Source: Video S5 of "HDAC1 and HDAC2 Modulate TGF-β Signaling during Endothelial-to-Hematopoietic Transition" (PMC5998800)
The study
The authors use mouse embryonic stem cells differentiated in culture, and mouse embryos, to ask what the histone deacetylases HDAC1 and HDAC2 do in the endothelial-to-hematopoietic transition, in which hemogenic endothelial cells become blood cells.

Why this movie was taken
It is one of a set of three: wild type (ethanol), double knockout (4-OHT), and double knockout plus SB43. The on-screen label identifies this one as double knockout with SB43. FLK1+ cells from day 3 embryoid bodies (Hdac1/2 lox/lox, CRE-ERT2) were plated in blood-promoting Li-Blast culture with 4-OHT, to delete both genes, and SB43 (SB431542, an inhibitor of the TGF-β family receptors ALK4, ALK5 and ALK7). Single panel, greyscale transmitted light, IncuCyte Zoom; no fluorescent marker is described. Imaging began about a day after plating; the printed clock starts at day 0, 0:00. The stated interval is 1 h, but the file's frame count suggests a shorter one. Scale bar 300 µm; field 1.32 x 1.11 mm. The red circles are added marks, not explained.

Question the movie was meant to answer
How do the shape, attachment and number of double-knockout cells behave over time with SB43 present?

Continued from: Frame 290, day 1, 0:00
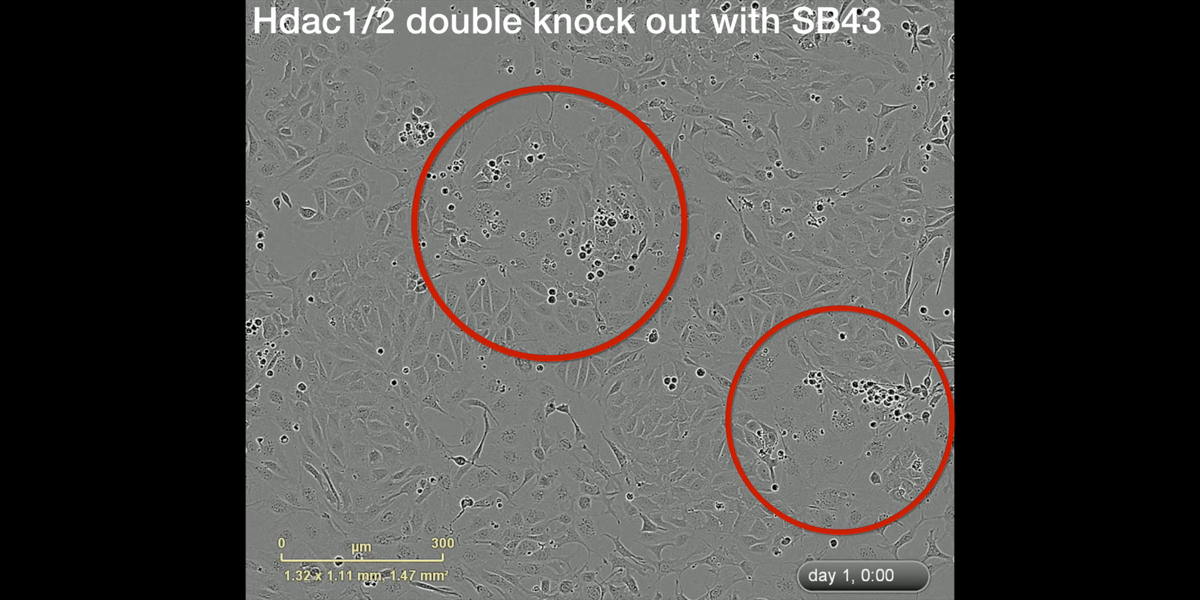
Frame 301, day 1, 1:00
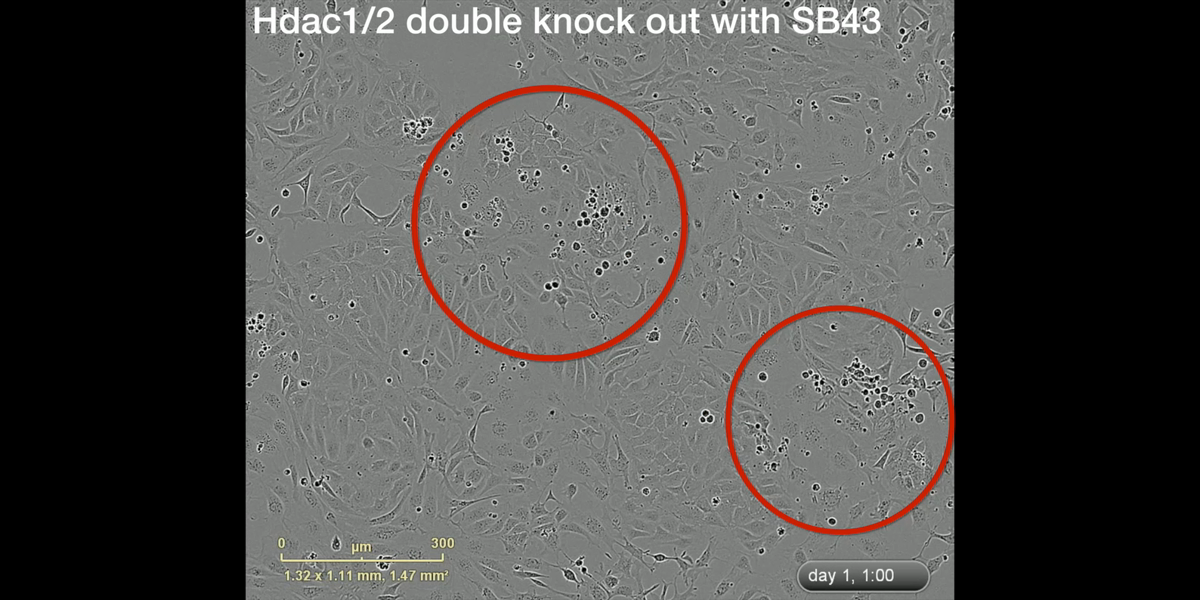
The loosely attached cells again exchange contacts within an hour. In the smaller circle, the band-like main cluster becomes an open, slanting group, with a rough, tightly packed knot at its upper end and smooth round cells trailing below. The small clump beside it strings out into a chain. This again fits weak, renewable adhesion, as early blood cells might show, but does not prove their identity. On the circle's left side, the mass loses its long process and is replaced by scattered round bodies, so its respreading wasn't lasting; dispersal or death could explain this.

Most irregular bodies between the circles have gone, as have the long spindles there. Living cells may have respread or moved, or fragments may have been engulfed or carried away, so my reading of them as fragments is uncertain. At the left margin of the culture, star-shaped and long-branched cells appear, suggesting active protrusion, while the flat layer stays attached.

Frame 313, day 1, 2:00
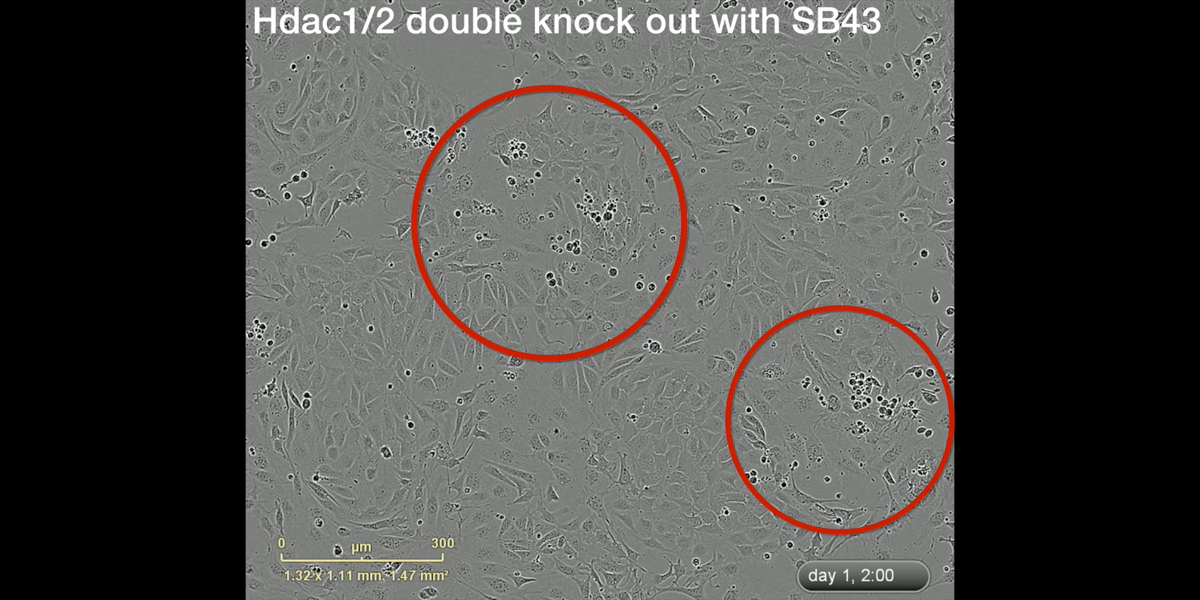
The round cells keep exchanging weak contacts while nearby adherent cells rapidly remodel their protrusions. In the smaller circle, the slanting group gathers within the hour into a compact set of smooth round cells with a second knot beside it, so the rough upper end was probably living cells packed together. In the larger circle, the upper-left string also tightens into a ball, whereas the group beyond that edge spreads into a row. A trio between the circles is gone from its spot, as expected of weakly held cells, such as early blood cells, though their identity remains unproven.

On the smaller circle's left and lower sides, long spindles lie where there were mostly round bodies and flat cells. Some cells may have respread, or spindles may have crawled in. Left of the larger circle, the long-branched cell is replaced by a compact, ruffled one, probably after retracting its processes, but early death could look similar. The flat sheet stays attached.

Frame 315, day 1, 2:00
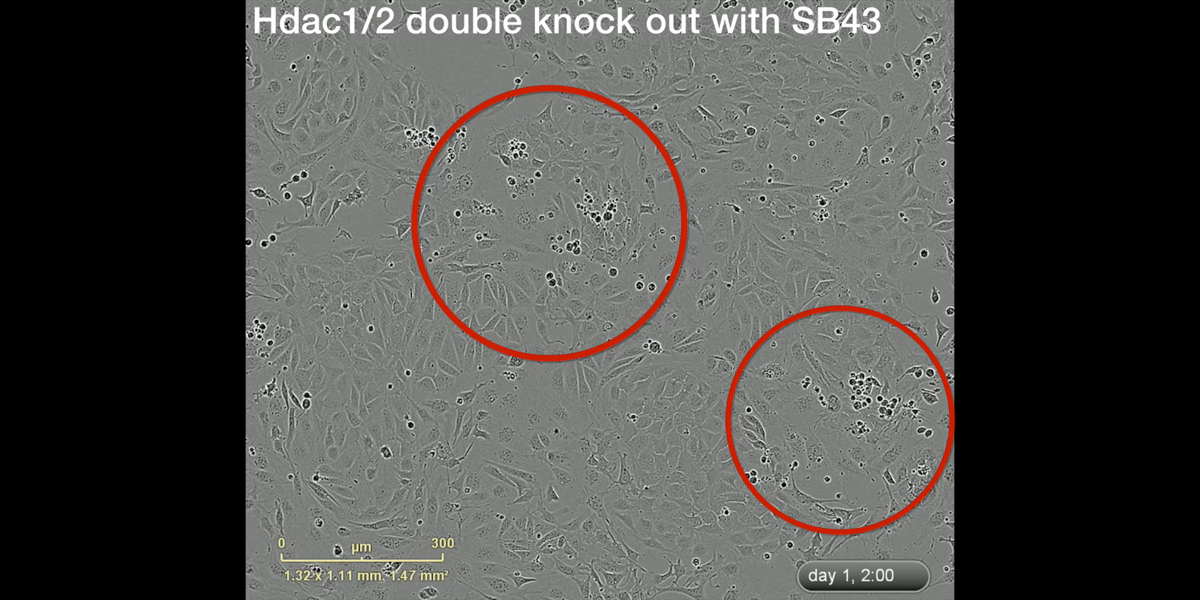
The cells show no change here: the clock still reads day 1, 2:00 and every outline matches, so this is one exposure held on screen and says nothing about whether motility, division or death has slowed.

The held view does show two things about cell state. In the larger circle, the round bodies over the central island vary widely in size, from smooth, cell-sized spheres to much smaller beads, so this group probably mixes loosely attached cells, the possible blood cells, with fragments of dying ones. Its bodies shouldn't all be counted as emerging cells, and a smooth outline alone does not prove that a sphere is healthy.

Several flat cells in the same circle are also unusually broad, with dark granules across the cell body. These may be vesicles or engulfed debris. Enlargement after HDAC loss is possible, but wild-type cultures from the same study contain similar broad, granular cells, so the knockout need not be the cause.

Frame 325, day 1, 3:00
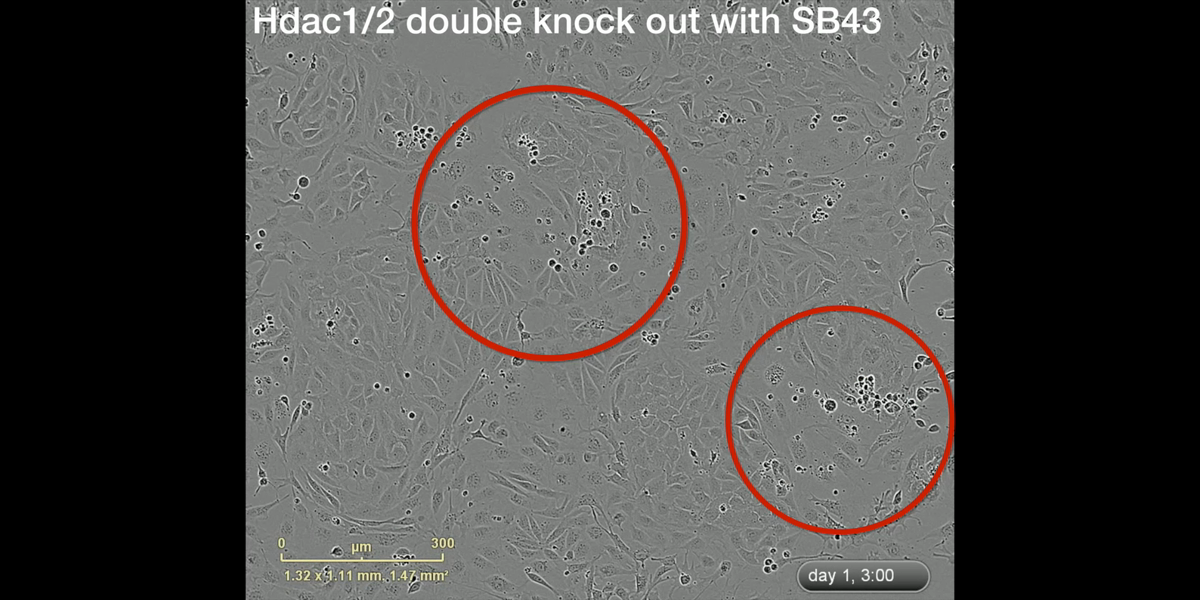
The loosely held cells separate again, so the last hour's packing was temporary. In the larger circle, the upper-left ball draws out into a string, with small beads at one end and cell-sized spheres trailing, while the round bodies over the central island spread into a longer, more open line. Yet a nearby pair stays put, so adhesion differs between cells. This still fits weakly attached blood cells mixed with fragments, without proving identity.

Just beyond that circle's lower right edge, a large round body with smaller ones beside it gives way to a clump of about six small bodies. Unpacking or apoptotic fragmentation is likelier than several divisions in one hour.

The beaded row inside the circle's left side is replaced by flat, granular cells, possibly after engulfment or respreading. Beside the island, a four-cornered cell becomes teardrop-shaped with a thin tail, as a crawling cell would. In the smaller circle, the lower spindles shorten or disappear, showing unstable spreading. The surrounding sheet stays attached.

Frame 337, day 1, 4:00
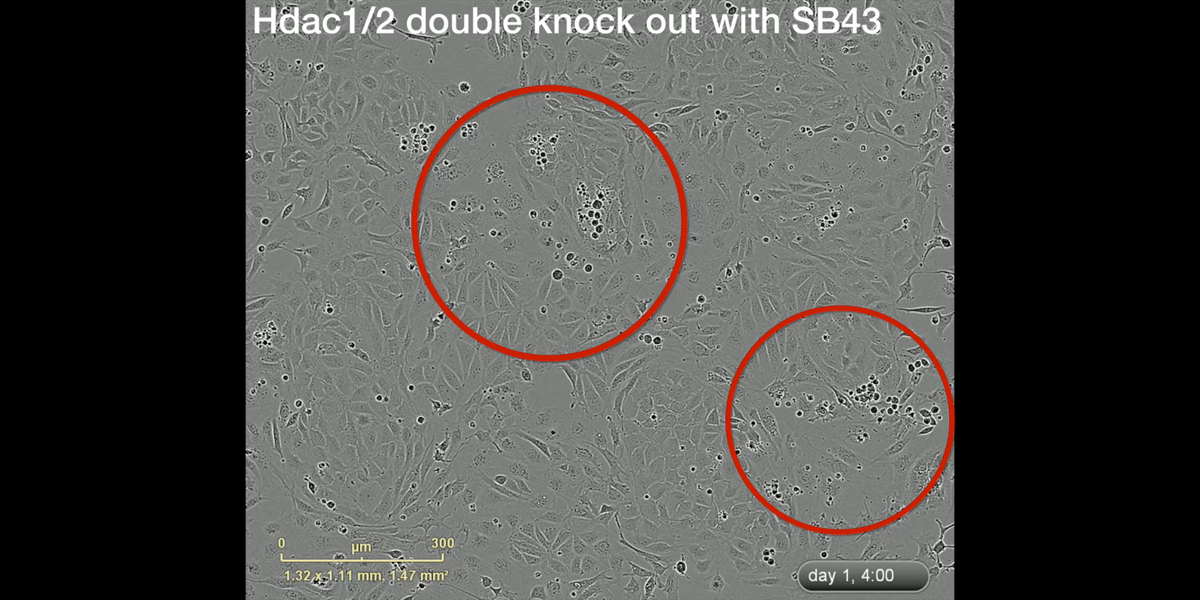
The round cells regroup at several sites, so weak, renewable contacts still describe them better than steady detachment. In the larger circle, the upper-left string becomes a broader cluster of about ten round bodies, while the open line on the central island draws into a tighter column. In the smaller circle, the main group does the reverse, separating into a small knot and looser round cells. At its upper right edge, angular refractile cells give way to smooth spheres, probably as cortical tension rounds them. This fits blood-cell emergence without proving it.

The small bodies beyond the larger circle's lower right edge are replaced by two or three cell-sized ones, so apoptotic fragmentation there now looks less likely.

In the smaller circle, a large, granular round cell gives way to an irregular, knobbly body, which could be respreading or dying. Beyond that circle's upper right edge, a curved cell flattens and a spindle appears, showing continued protrusion. The flat sheet stays attached.

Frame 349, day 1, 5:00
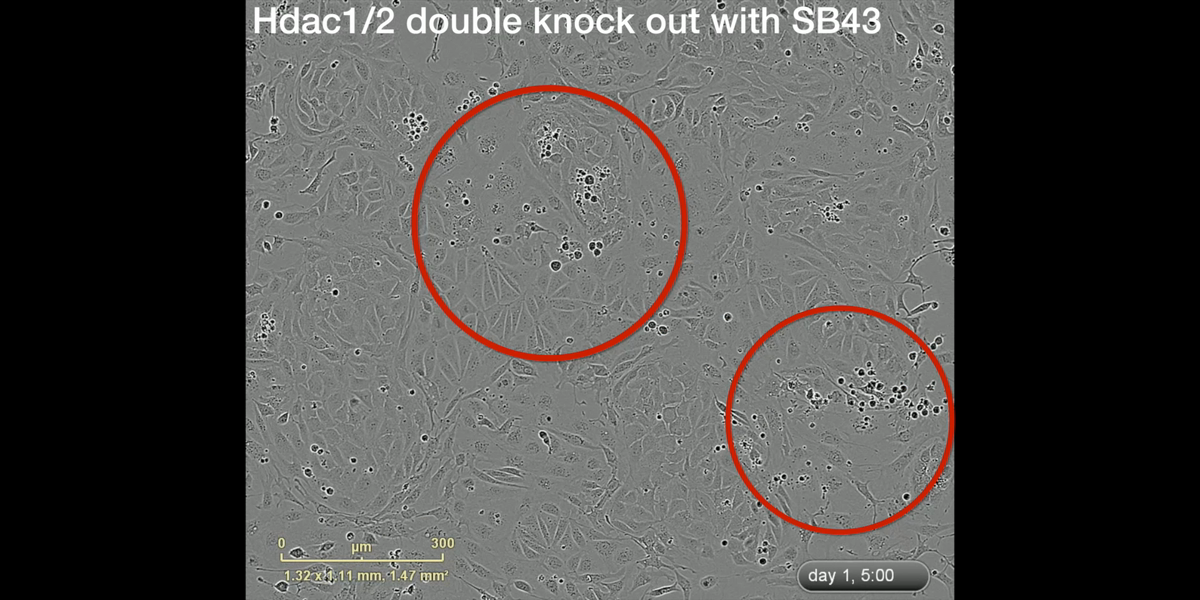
The loosely held cells keep redistributing over an adherent layer that stays attached. In the larger circle, the column on the central island shortens as its lower spheres leave, and a trio appears just below it. These are probably the same cells, perhaps joined by the single sphere already there. A few tens of micrometres in an hour is within reach of crawling or drift, whereas three new cells by division is unlikely. The largest sphere nearby hardly moves, so adhesion still differs between cells.

In the smaller circle, the right side of the main group opens into scattered spheres, and the clump on its left loosens beside long, thin processes. This fits weakly attached early blood cells, though their identity remains unproven.

On the larger circle's left side, an angular, refractile cell gives way to flat, granular cytoplasm, probably by respreading. A spiky, tailed cell nearer the island suggests crawling or contraction. Fine beads persist on the island, so some death probably continues.

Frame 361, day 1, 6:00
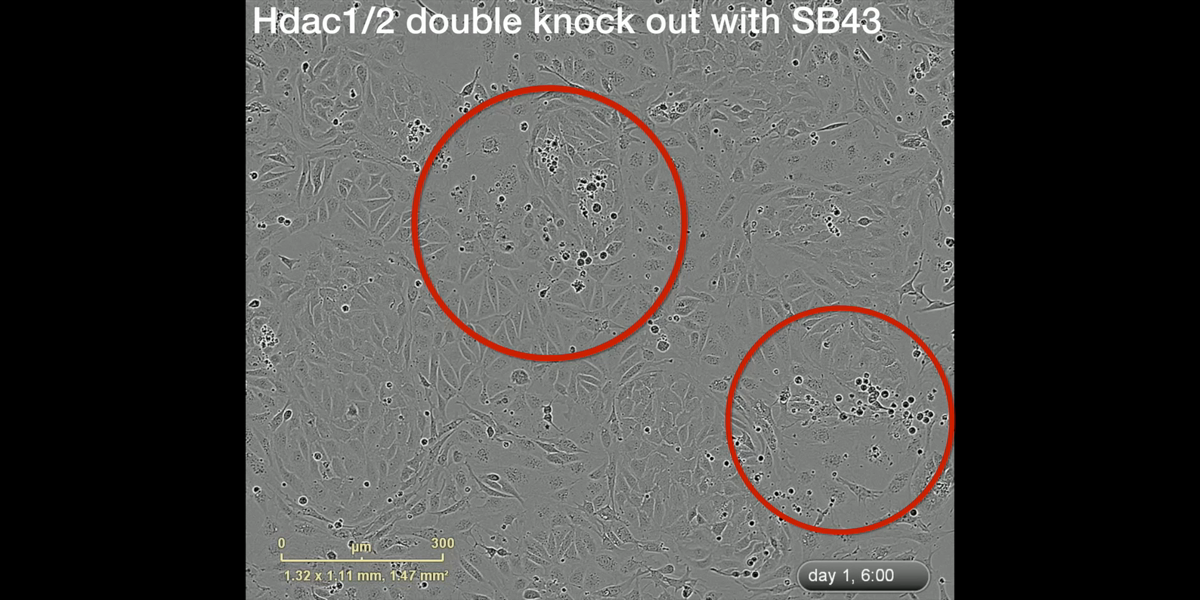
The loosely held cells separate further in some places and stay together in others, while adherent cells under and around them keep reshaping. In the smaller circle, the ragged clump left of the main group gives way within the hour to separate, smooth round cells. Packed or elongated cells probably rounded up and let go of one another, as in blood-cell emergence, though rearrangement or loss is also possible. The main group becomes more open.

In the larger circle, the trio below the central island most likely persists: three touching spheres lie about 25 µm from where it was, so these cells hold to one another while gripping the layer only weakly. Below them, the large smooth sphere is no longer seen; a crumpled, knobbly body lies some 50 µm from its last position, possibly the same cell, beside a small, tailed cell. Above and left of the circle, the cluster of smooth spheres is replaced by a smaller group of finer bodies; dispersal of the larger cells or fragmentation could explain this.

At the smaller circle's left edge, flatter, curved cells lie where dark spindles were, and the hooked cell beyond its upper right edge is replaced by a thin, extended one. Both fit respreading or migration. The flat layer stays attached.

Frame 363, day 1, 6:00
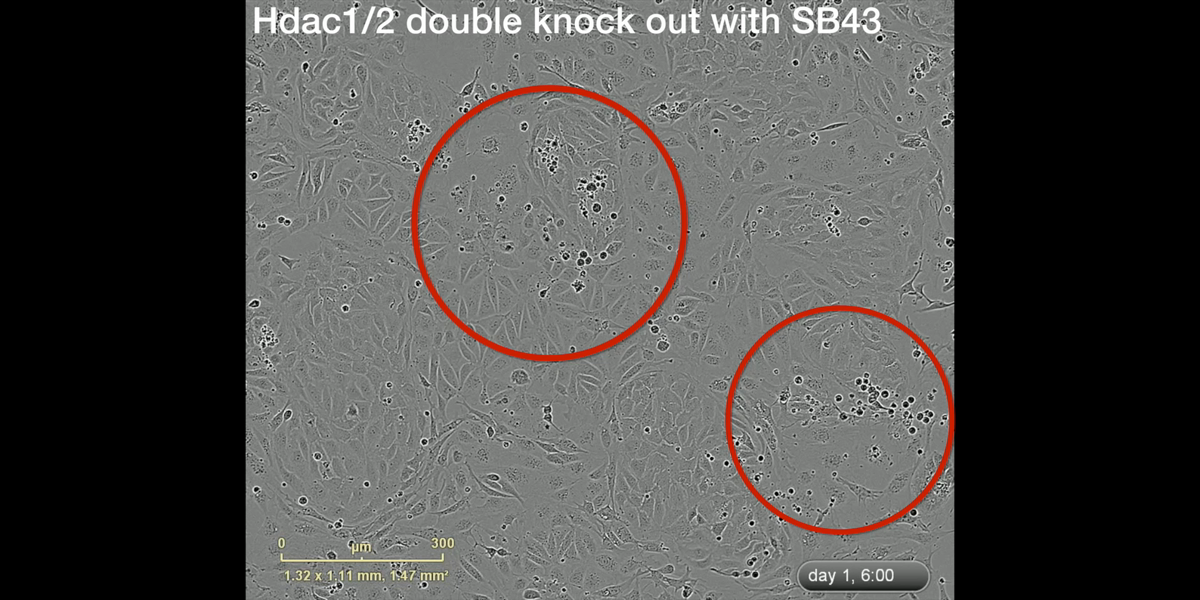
The cells show no change here: the clock still reads day 1, 6:00 and every cell keeps its outline, so one exposure is being held and nothing can be said about the pace of motility, division or death.

The held view does help separate cell states in the larger circle. The three spheres touching below the central island are smooth and cell-sized, consistent with living, weakly attached cells, whereas the body just beneath them is crumpled and knobbly, as in a cell that is contracting, ruffling or blebbing; dying is possible but not shown. On the island, beads much smaller than cells sit beside larger spheres, so fragments probably still mix with possible blood cells. Pointed, flat cells lie side by side across the circle's lower part, where wide areas were bare at the start. The adherent population has therefore spread or grown despite 4-OHT and SB43 treatment, though deletion in these particular cells isn't shown.

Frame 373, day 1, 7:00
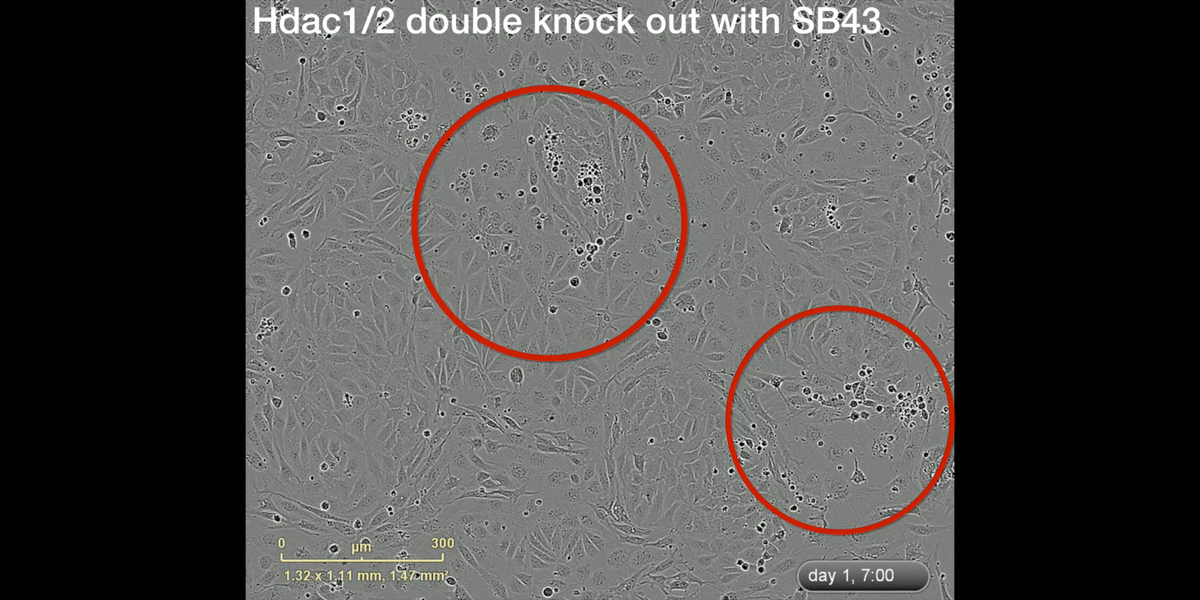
The loosely held cells sort into different states within the hour, some packing together and others regaining a grip. In the smaller circle, the separate spheres on the right are replaced by a dense cluster of cell-sized spheres and finer beads, so weakly adhesive cells have probably gathered with fragments of dying ones; the beads could also be blebs. In the middle of the group, angular and tailed cells now join the spheres, consistent with partial respreading rather than a one-way release of blood cells.

At the group's left end, a knobbly body gives way to a star-shaped cell with long processes, so it was probably alive and has respread. The reverse happens below, where a long, branched cell shortens into a compact body with one thin process, probably by actomyosin contraction.

In the larger circle, a large smooth sphere now lies within about 10 µm of where the crumpled body was, most likely the same cell rounded up again, so its crumpling was probably a reversible change of the cell surface. The touching spheres above it shift some 25 µm toward the island and join others in a small group. Fine beads become more prominent on the island, which fits continuing death. The flat layer stays attached.

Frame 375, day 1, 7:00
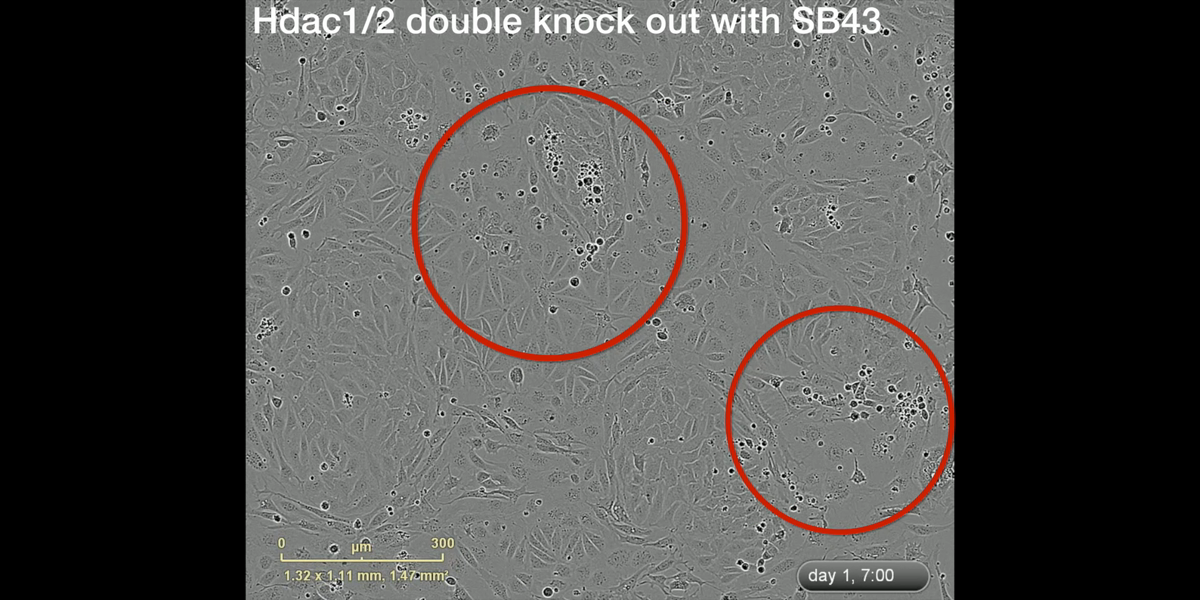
The cells show no change here: the clock still reads day 1, 7:00 and every outline matches, so one exposure is being held and it says nothing about the pace of motility, division or death.

The held view does show that the round cells are unevenly distributed. Many gather in a few foci, chiefly the main groups in the smaller circle and the central island in the larger one, with smaller foci outside the circles, while much of the adherent layer carries only scattered single spheres. Such clustering would fit local patches of hemogenic endothelium releasing blood cells, but local death or the gathering of weakly attached cells could also produce it.

The foci also differ. In the smaller circle's middle group, cell-sized spheres touch angular cells with short processes, suggesting living cells in mixed attachment states. On the larger circle's island, many fine beads surround a few larger spheres, so fragments of dying cells probably contribute more there.

